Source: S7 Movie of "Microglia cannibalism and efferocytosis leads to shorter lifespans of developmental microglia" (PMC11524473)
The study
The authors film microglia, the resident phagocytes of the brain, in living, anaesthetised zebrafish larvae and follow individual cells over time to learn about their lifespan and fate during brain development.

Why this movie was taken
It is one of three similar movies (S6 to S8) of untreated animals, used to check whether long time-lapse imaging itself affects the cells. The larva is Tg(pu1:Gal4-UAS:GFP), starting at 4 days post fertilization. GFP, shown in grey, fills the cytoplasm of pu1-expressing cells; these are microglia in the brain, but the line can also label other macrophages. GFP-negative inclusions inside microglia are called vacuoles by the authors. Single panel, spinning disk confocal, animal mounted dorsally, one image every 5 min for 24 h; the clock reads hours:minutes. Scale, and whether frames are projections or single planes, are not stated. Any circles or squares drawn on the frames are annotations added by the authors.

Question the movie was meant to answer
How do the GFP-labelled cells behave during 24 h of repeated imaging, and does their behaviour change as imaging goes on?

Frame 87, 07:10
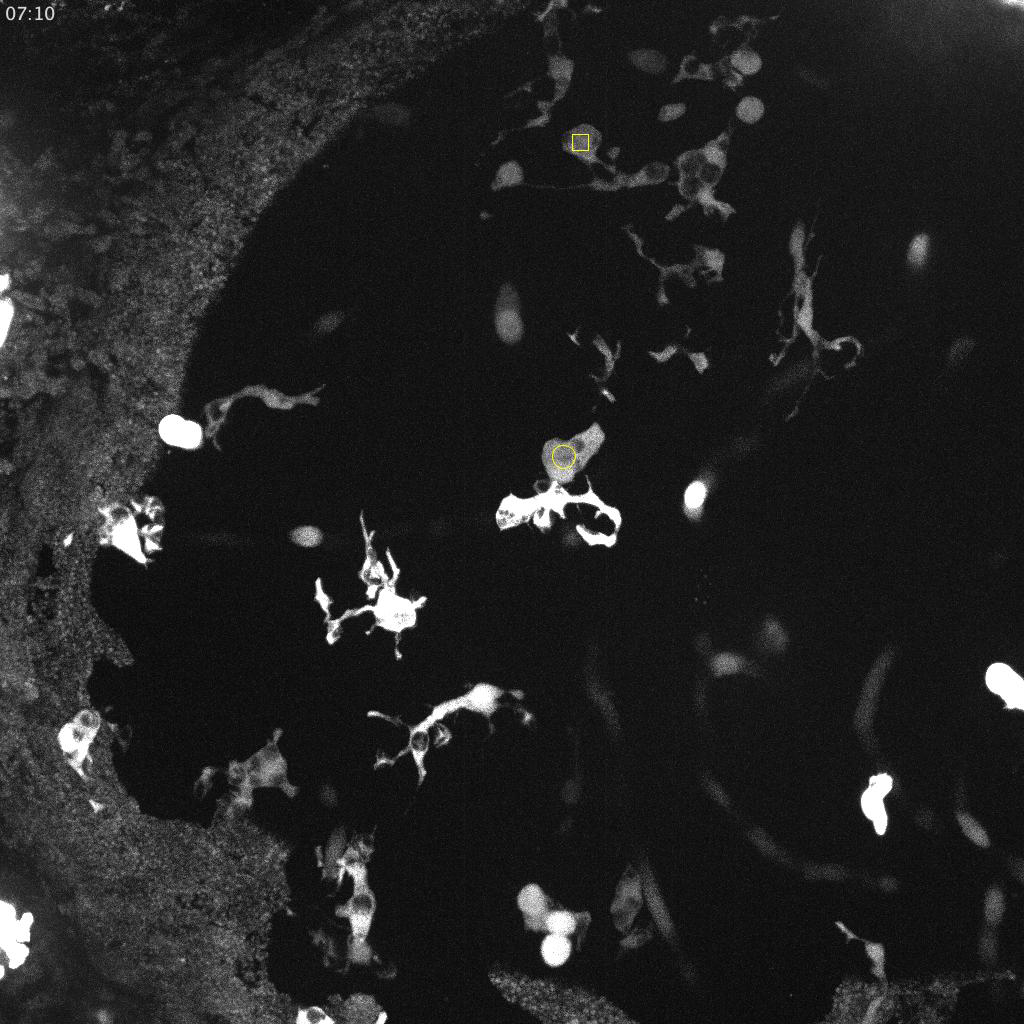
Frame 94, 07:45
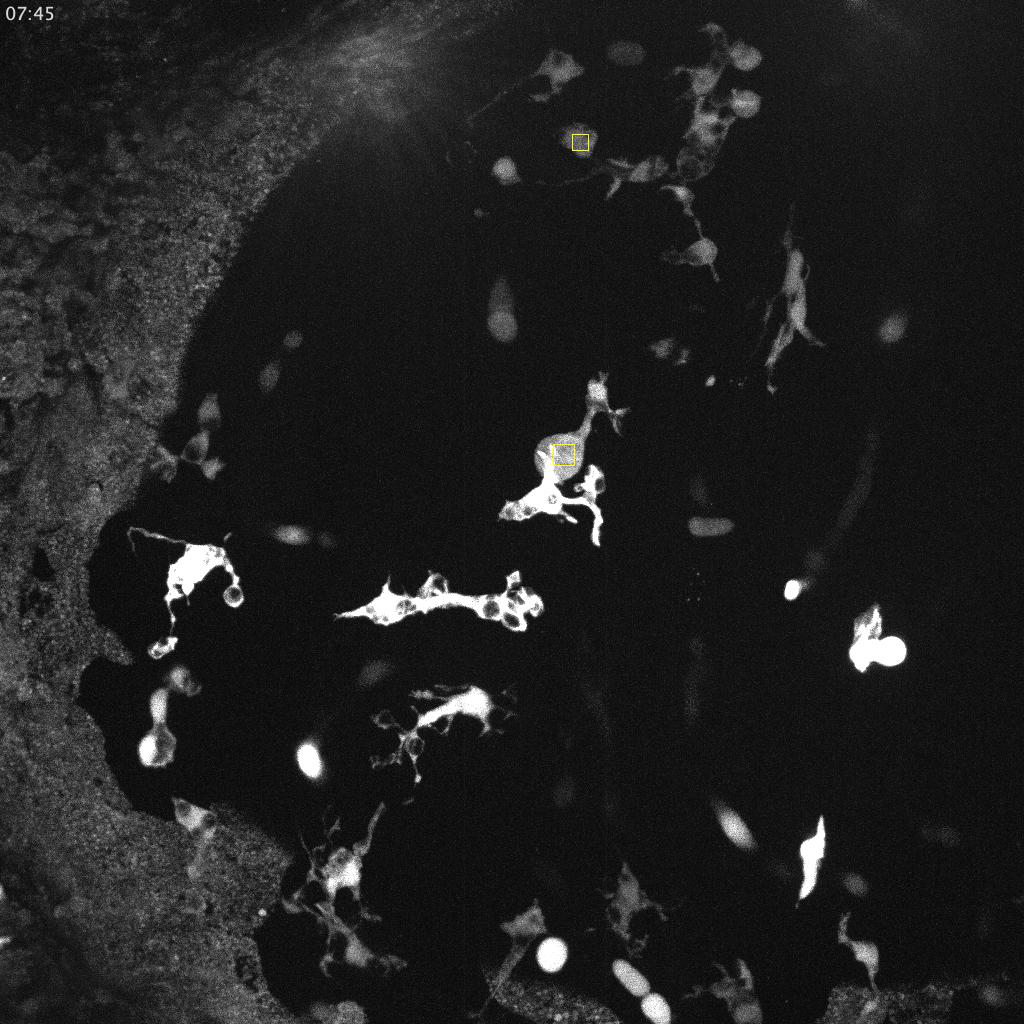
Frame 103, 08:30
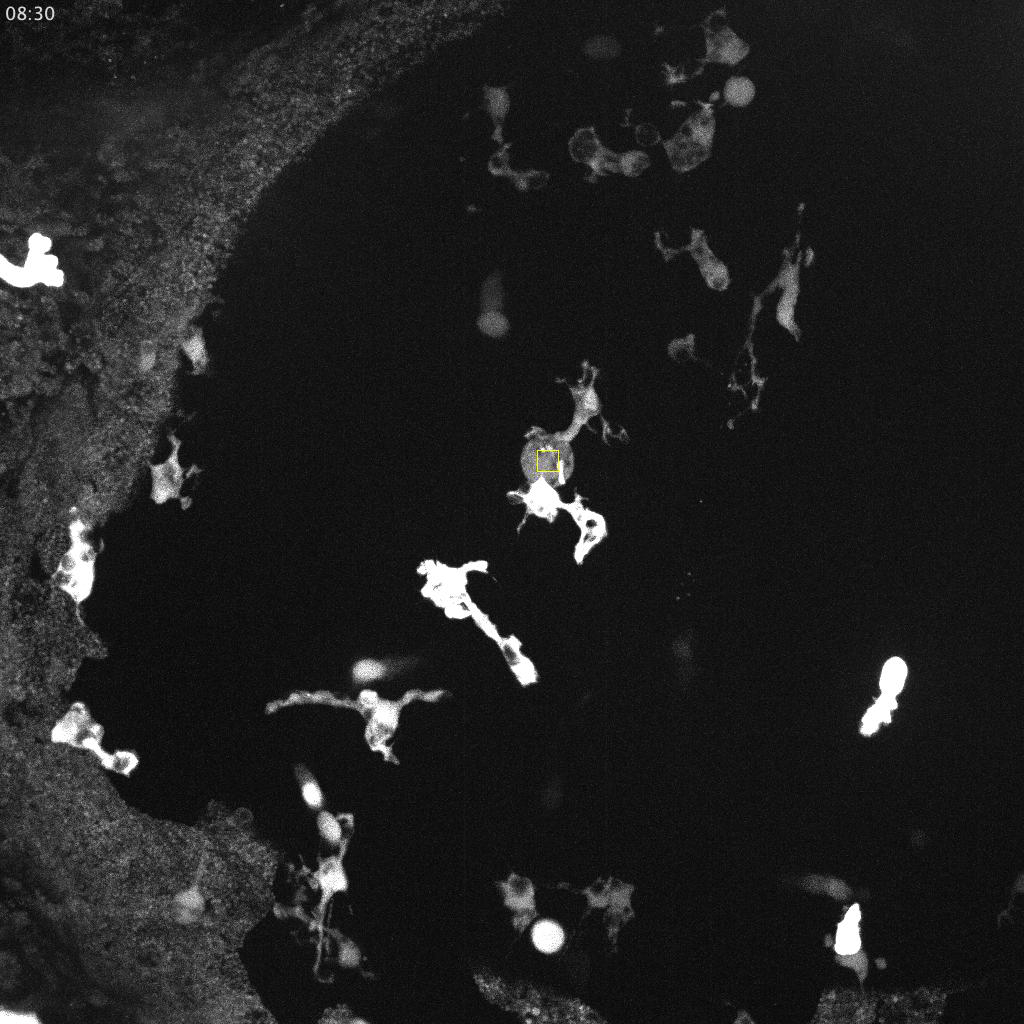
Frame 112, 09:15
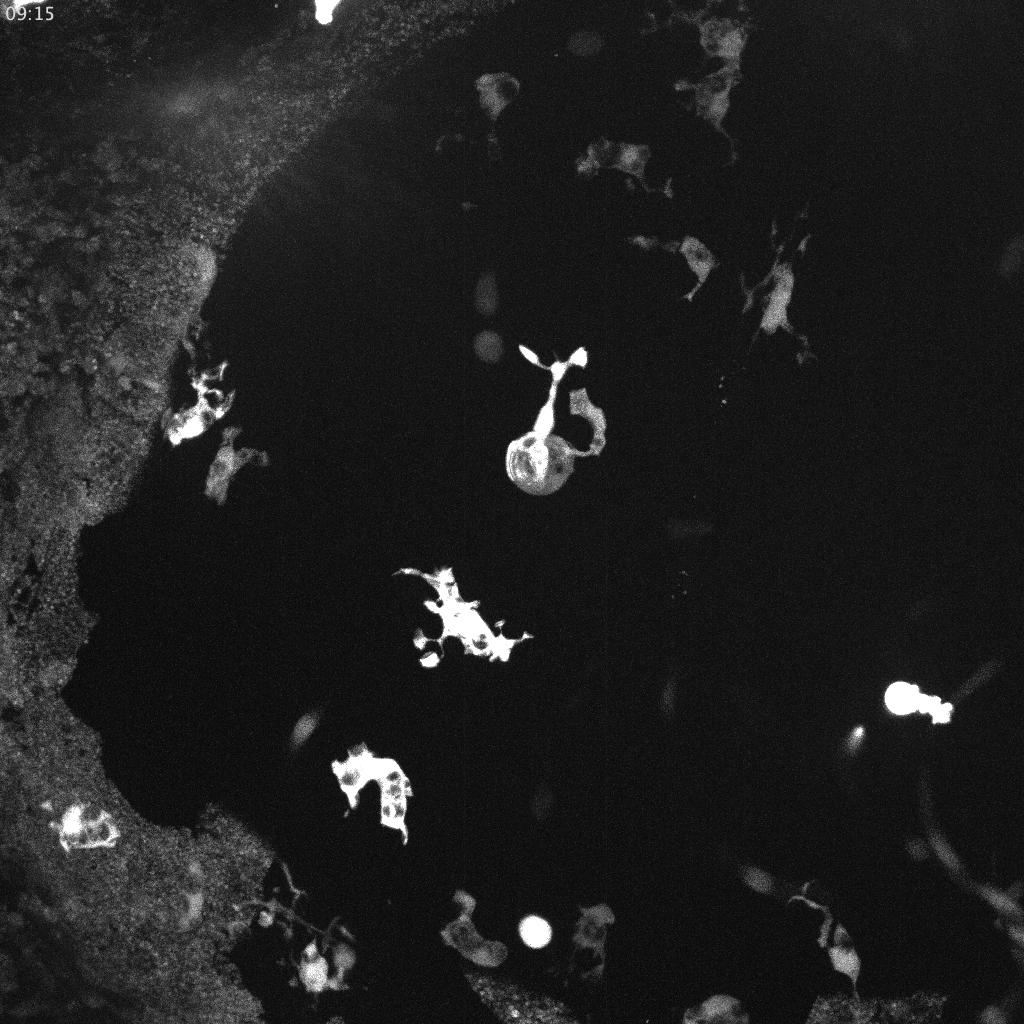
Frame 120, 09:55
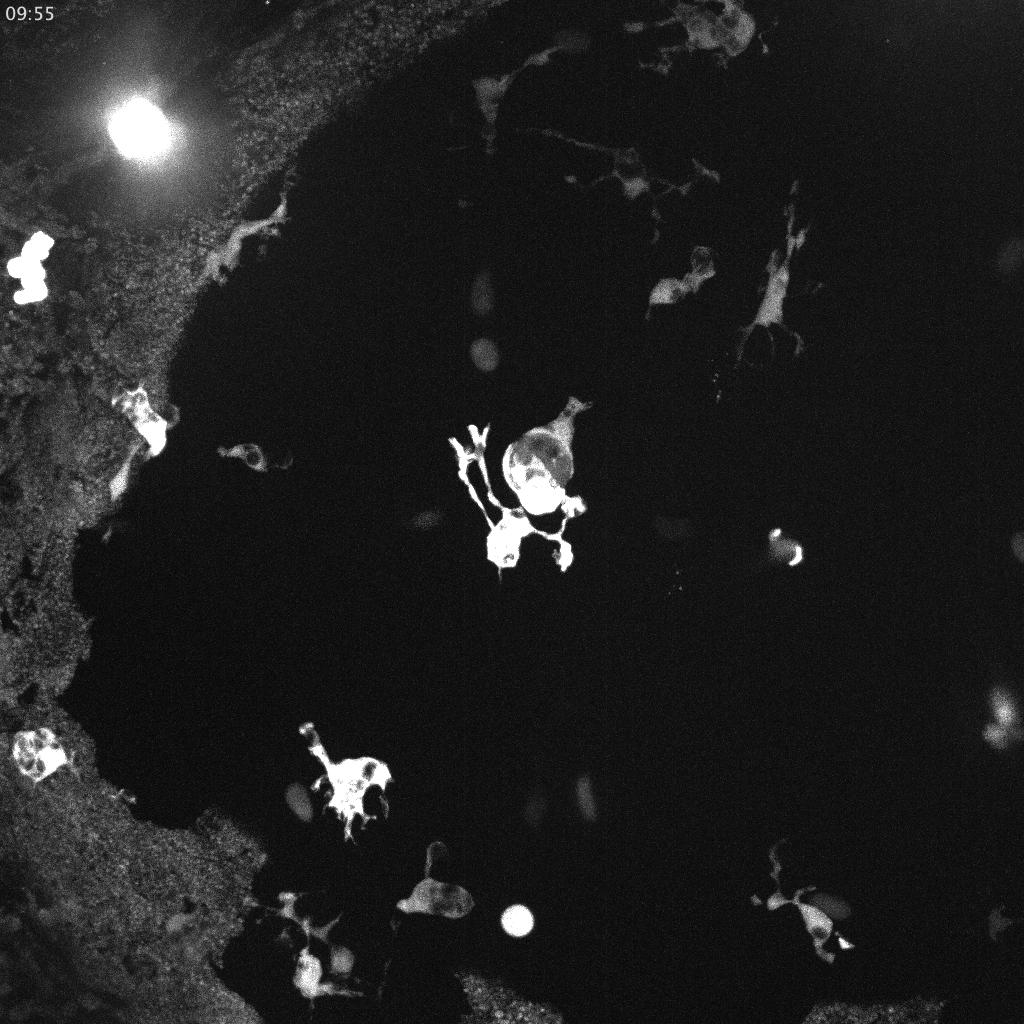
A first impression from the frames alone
A microglia engulfs a whole GFP-positive, probably microglial, cell that dies without fragmenting. Seen: the bridged, rounded body becomes a smooth ball, is marked dead by the authors at 07:40, stays in one piece while a bright microglia holds and wraps it, and is enclosed by 10:20-10:30. A dimmer compartment lies inside a spindle-shaped microglia at 13:45. My earlier measurements gave slight widening and GFP thinning before wrapping. Inference: swelling without fragmentation fits an oncotic or lytic death better than classical apoptosis, yet the GFP is not released before uptake, so the corpse may be cleared before it ruptures. That the target is a microglia is probable, not proven.

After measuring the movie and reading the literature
Two dying microglia swallowed whole before bursting
In films of the developing fish brain, 2 of 14 marked dying immune cells rounded up, swelled and were wrapped by neighbours of the same kind while still full of fluorescent protein, whereas 6 of the 14 lost it suddenly.

First, what is untested. There is no death reporter, membrane dye or z-stack, and my attempts at a bleaching or size control failed. The mode of death and membrane integrity are therefore open.

Microglia in the young zebrafish brain die and are eaten by other microglia. The source paper reports this, plots all scored deaths as bursts (Fig 1i) and describes the meal as debris. This movie holds a death that fits less well.

The central cell is two-lobed and vacuolated until 07:25 and becomes a smooth ball by 07:50, marked dead by the authors at 07:40. In the next 75 minutes it widens by 18-21% at three edge thresholds, about 1.6-1.8 times the volume if spherical. Its GFP dims, but intensity times area holds at 0.95-1.22 of the start, which suits dilution rather than leakage if frames are projections. No fragments appear. A bright microglia spreads over it and a near-closed ring is seen at 10:20-10:50. A second bright microglia joins for a time, so the final eater is uncertain. A dim compartment then travels within one cell and darkens, with noisy values.

How common is it? Among 14 deaths marked in S6-S8, 2 are clear cases: this one and a ball in S8, which widens, is wrapped by dimmer cells and fades inside them. The S8 target is brighter than its eaters, which argues against an overlay illusion, but it is saturated, so its GFP total is unknown. A third, also in S7, is rimmed but does not clearly swell and loses about 29% of its GFP around wrapping. Six lose GFP abruptly and five are slow, faint or unscorable. Outside the marked set, the S5 ball loses almost all signal in one frame, and an S2 cell swells and then loses its GFP in one frame despite contact with a microglia. S1 is a crop of S6 and adds no case. Whole uptake is thus the minority, and contact does not reliably prevent rupture.

The best reading is whole-cell engulfment of a swollen, GFP-retaining cell, seen in two cells. That it is necroptosis caught before rupture is inference; unfragmented apoptosis or small-pore necrosis remain possible. In culture, whole necroptotic cells are engulfed, but after membrane integrity is lost. What remains new is the order of events in the living brain. A membrane-impermeant dye with two-colour z-stacks would decide it.

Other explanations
1. Phagocyte lies over rather than round the target (about 15%). Against: near-closed ring, compartment carried by one cell, S8 with reversed brightness. For: no z-stack. 2. Apoptosis without fragmentation, engulfed early (about 25% as death mode). For: GFP retained; Z-VAD lowers debris in the paper. Against: swelling, no blebs; the paper found no Casp3+ or PSVue+ microglial cell bodies. 3. Small-pore necrosis: membrane already permeable to small dyes but retaining GFP (about 30%, compatible with whole uptake). Cannot be tested here. 4. Fusion or entosis (about 5%). Against: active wrapping of a passive ball; separate dim compartment. 5. Target is another macrophage (about 10%). Against: vacuolated and inside the brain; no 4C4 in this movie. 6. Focus change explains the growth (about 10%). Against: the growth is steady and similar at three thresholds. For: no working size control. 7. Phototoxic death of this cell (cannot tell): the text reports equal death in imaged and non-imaged fish.

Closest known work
Nearest: PMC11524473 (source, opened): same microglia-eats-microglia process; differs in scoring death as a burst and the meal as debris. PMC6796833 (opened, passages): cultured cells engulf whole necroptotic cells through a phagocytic cup, but almost all eaten cells were Sytox-positive, having lost membrane integrity first; here GFP is retained at wrapping, in living brain, but Sytox-type permeability is untested, so the two may agree. PMC11527359 (primer, opened, passages): 'shrink up and burst, leaving behind debris'. Abstract only: PMC9592609 (mouse, microglial debris cleared mainly by astrocytes), PMC10084608 (review, uptake of necroptotic cells), PMC9674339 (zebrafish microglia engulf apoptotic neurons). Left as new: the in vivo order, swelling and wrapping before GFP loss, in 2 cells.

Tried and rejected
Pre-rounding segmentation unstable: no volume before death is claimed. Fits after frame 111 follow the phagocyte: discarded. Bleach and size controls failed twice; skin signal did not fall (23 to about 33), which only argues against global dimming. Second S7 cell: earlier reading of steady GFP narrowed, since it fell about 29% around wrapping and did not clearly swell. S6, 9 marks: 6 abrupt; 606,333 and 445,829 fade slowly without visible whole uptake near the mark; 372,712 unscorable. S8: 314,789 fades slowly and 550,657 is ambiguous. S1 matches S6 at frame 40 (template correlation 0.80), so its in-place loss is not an independent case. S2 had no convincing match (best 0.68). S5 ball shrinks slightly (radius 21.1 to 19.2) before vanishing. 'Prompt wrapping prevents spillage' is withdrawn as a claim.

